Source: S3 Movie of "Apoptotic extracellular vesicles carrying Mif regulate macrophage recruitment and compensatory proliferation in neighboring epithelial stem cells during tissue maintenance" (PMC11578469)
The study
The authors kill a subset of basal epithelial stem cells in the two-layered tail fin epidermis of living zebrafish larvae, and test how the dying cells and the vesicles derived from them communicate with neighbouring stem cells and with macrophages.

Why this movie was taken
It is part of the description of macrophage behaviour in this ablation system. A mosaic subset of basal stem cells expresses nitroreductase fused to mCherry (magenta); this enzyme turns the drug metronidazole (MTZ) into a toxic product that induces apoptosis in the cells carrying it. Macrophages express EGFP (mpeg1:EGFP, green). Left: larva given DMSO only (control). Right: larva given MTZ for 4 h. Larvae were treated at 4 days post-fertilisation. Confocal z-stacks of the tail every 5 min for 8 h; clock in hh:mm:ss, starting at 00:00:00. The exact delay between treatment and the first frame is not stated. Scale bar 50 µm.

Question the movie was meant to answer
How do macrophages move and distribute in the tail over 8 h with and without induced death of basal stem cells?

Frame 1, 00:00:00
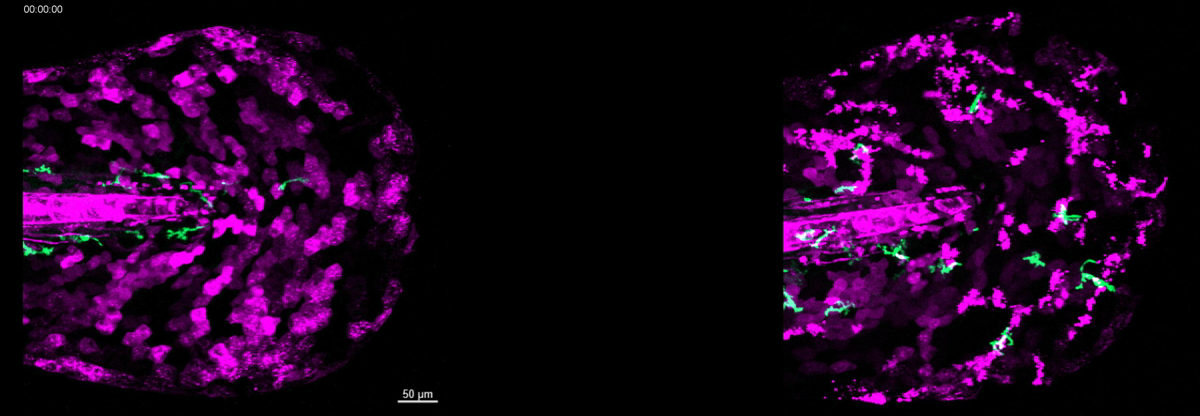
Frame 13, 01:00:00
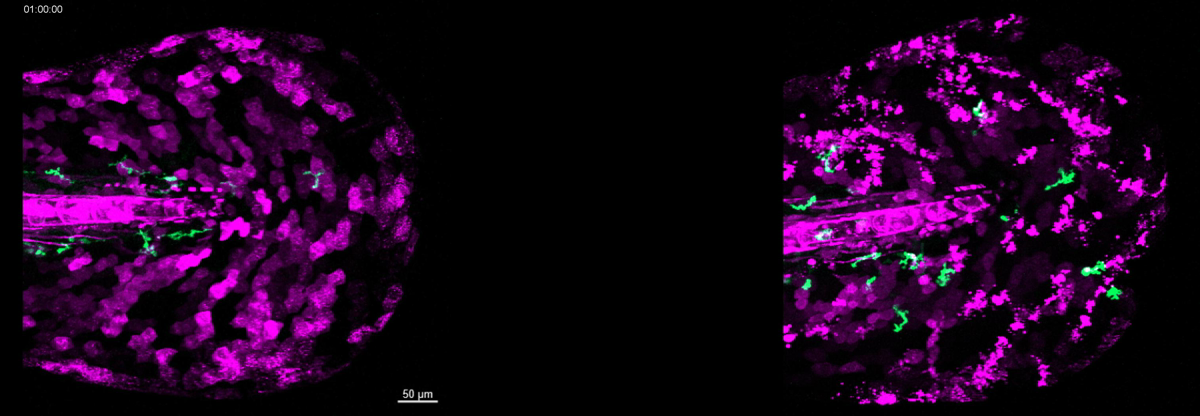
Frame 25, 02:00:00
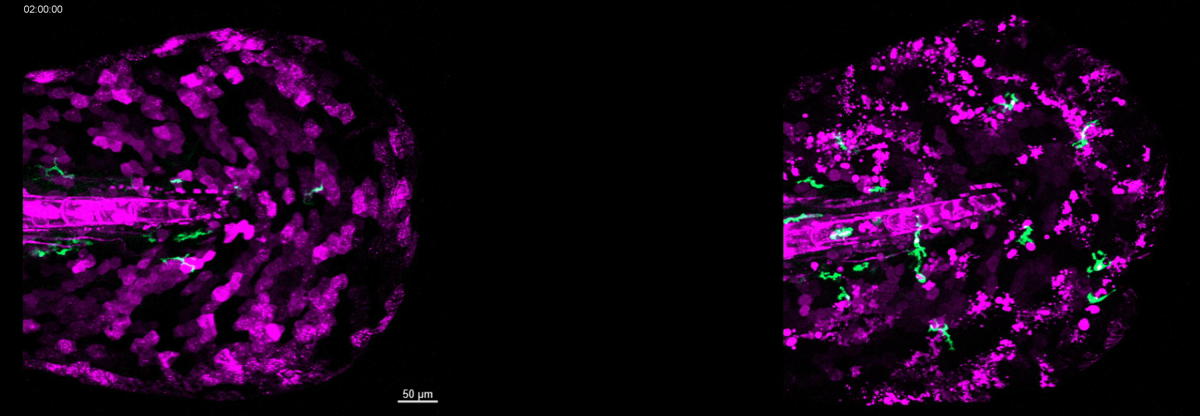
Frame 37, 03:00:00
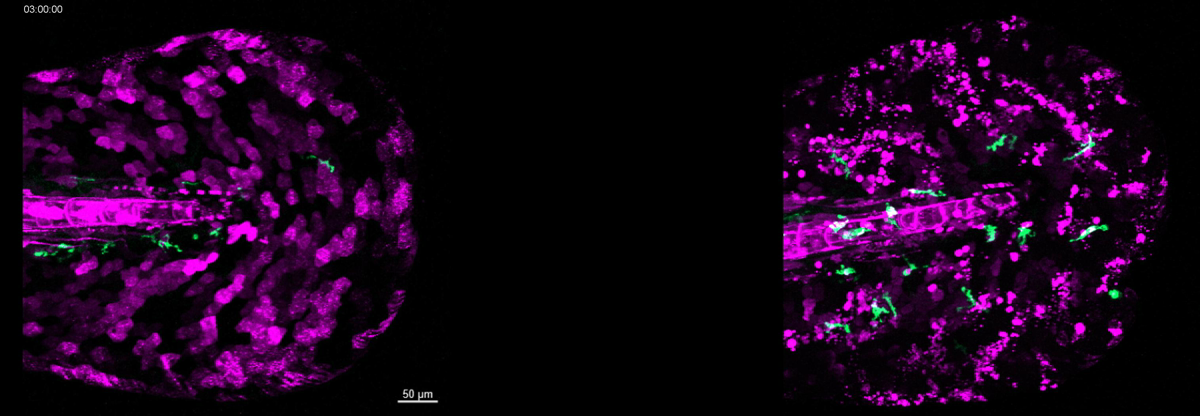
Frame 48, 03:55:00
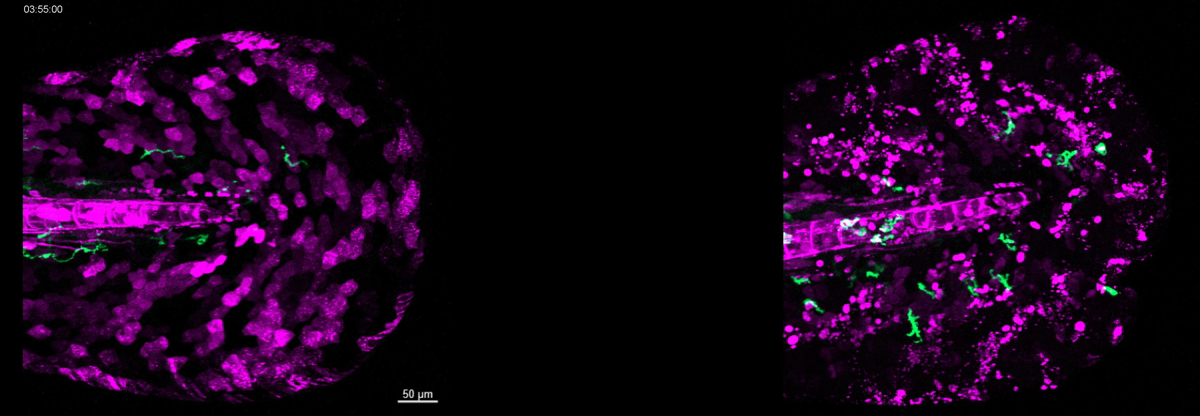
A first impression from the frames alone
Ragged corpses turn into smooth round bodies and fine specks in place, often with no macrophage on them. Frames: at 00:00 debris is jagged and chained. By about 02:00-05:00 the same areas hold discrete round bodies and small specks, including places with no EGFP in the sampled frames. Many round bodies then persist for hours. Knowledge: apoptotic cells fragment, and neighbouring epithelial cells can engulf the bodies. Inference: rounding may mark secondary swelling, extrusion, or enclosure in phagosomes of unlabelled basal neighbours. The last would make the epithelium itself a major clearing tissue and explain why macrophages pass these bodies by.

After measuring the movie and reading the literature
Skin corpses break up and round without macrophages
In one living zebrafish larva, ragged remains of killed skin stem cells came apart into rounder bodies and specks over five hours, including at least five bodies that no labelled macrophage was seen to approach, but the movie cannot show whether neighbouring skin cells had swallowed them.

What causes the rounding cannot be tested in this movie: neighbours and periderm are unlabelled, depth is collapsed and there is one treated larva. What can be tested is whether debris changes shape, and whether labelled macrophages were there.

The shape change is real. In frame 1 the killed basal stem cells lie as ragged, joined clumps; by 5 h there are more, smaller and more compact objects. Comparing the same number of brightest pixels in each frame removes fading, and blurring the first frame does not reproduce the result.

It also occurs without labelled macrophages. In fin zones that none approached within 7.5 µm in frames 1-60, form factor rose from about 0.63 to 0.85, under three macrophage detectors. Visited zones changed similarly. Of 42 round bodies at 5 h, 11-12 had never had a macrophage within 8 µm, whereas 26-27 lay where one had been at some time. Of 11 far bodies, 7 could be followed back to frame 1; 5 of those 7, from about four clusters, went from irregular to compact with no macrophage nearer than 15 µm. One ended less compact, one had no starting value and four were not traceable to the start. Part of the gain is touching pieces coming apart. A ragged unvisited edge corpse never rounded, so the change is not universal, and visits under 5 min would be missed.

The suggested meaning, enclosure in neighbouring cells, remains open. In S2 Movie the one engulfed fragment stays elongated inside its cell for about 3.5 h. Smooth bodies appear outside labelled cells in S1A Fig, but that label is mosaic. Rounding is therefore not a necessary sign of engulfment; the round bodies could still be inside cells.

I favour ordinary late apoptosis: vesicles shed (S1 Movie), joined corpses separate and residual corpses become compact. Their size, 8.6 µm median, resembles the 8.63 µm corpses measured by the same laboratory in 2019, which also reported corpses trapped under the periderm.

The larger conclusion is already printed. The source paper shows neighbouring stem cells engulfing vesicles and corpses, and says that macrophages engulf too few to explain clearance (Fig 1, S1, S11). S9 Fig adds macrophages over time but no debris shape. The macrophage-independent compaction was not described in what I read; it is a modest detail. A membrane label combined with macrophage depletion would settle it.

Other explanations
1. Rounding marks enclosure in phagosomes of unlabelled neighbours (about 20% as main cause). For: neighbours do engulf here, roughly 10-24 events per time point in S1B Fig (read off plot), S2 Movie. Against, n=1: the S2 fragment stays inside its cell for about 3.5 h with solidity 0.69-0.78 and aspect ratio 2.2-2.7; smooth bodies outside EGFP cells in S1A Fig, though EGFP is mosaic. This shows that rounding is not a necessary sign of engulfment; it does not show that the round bodies are extracellular.
2. Secondary swelling, lysis or trapping under periderm (about 15%). For: trapping and bulges reported. Against swelling: the one body already round when tracked shrank, 93 to 77 px at fixed threshold, though fading contributes. Trapping untested.
3. Macrophages or other phagocytes cause it (about 5%). For: 26-27 of 42 bodies lay where a macrophage had been, and some round bodies are inside macrophages. Against: 11-12 of 42 never within 8 µm. Visits shorter than 5 min and mpeg1-negative phagocytes are not excluded.
4. Fading, blur, threshold as full cause: rejected.

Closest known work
Nearest: PMC6400930 (Brock 2019, passages opened). Same line and drug: 2.27 µm apoptotic bodies, engulfment by p63+ neighbours, macrophages taking 8.63 µm corpses, trapping under periderm. What is left as new: only the timed ragged-to-compact change of residual debris away from macrophages, one larva.
PMC11578469 (source, passages opened): as above.
PMC13522565 (2026, passages opened): zebrafish embryonic surface epithelium engulfs Bax-killed cells; different stage and layer.
PMC5216131 (abstract opening only): unscavenged apoptotic cells progress to secondary necrosis via DFNA5.
PMC11390485 (abstract opening only): mouse hair follicle stem cells clear corpses.
Rasmussen 2015 on epidermal phagocytes is cited by Brock; my search did not return it.

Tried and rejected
Fixed-threshold shape counts alone (fading and threshold dependent). Uncorrected EGFP >30 visit map, replaced by bleed-corrected detectors. First backtracing by phase correlation jumped between bodies, replaced by template matching with a quality cut-off. Looking for bright bodies inside dim surviving cells with raised gain: not decidable in projection.

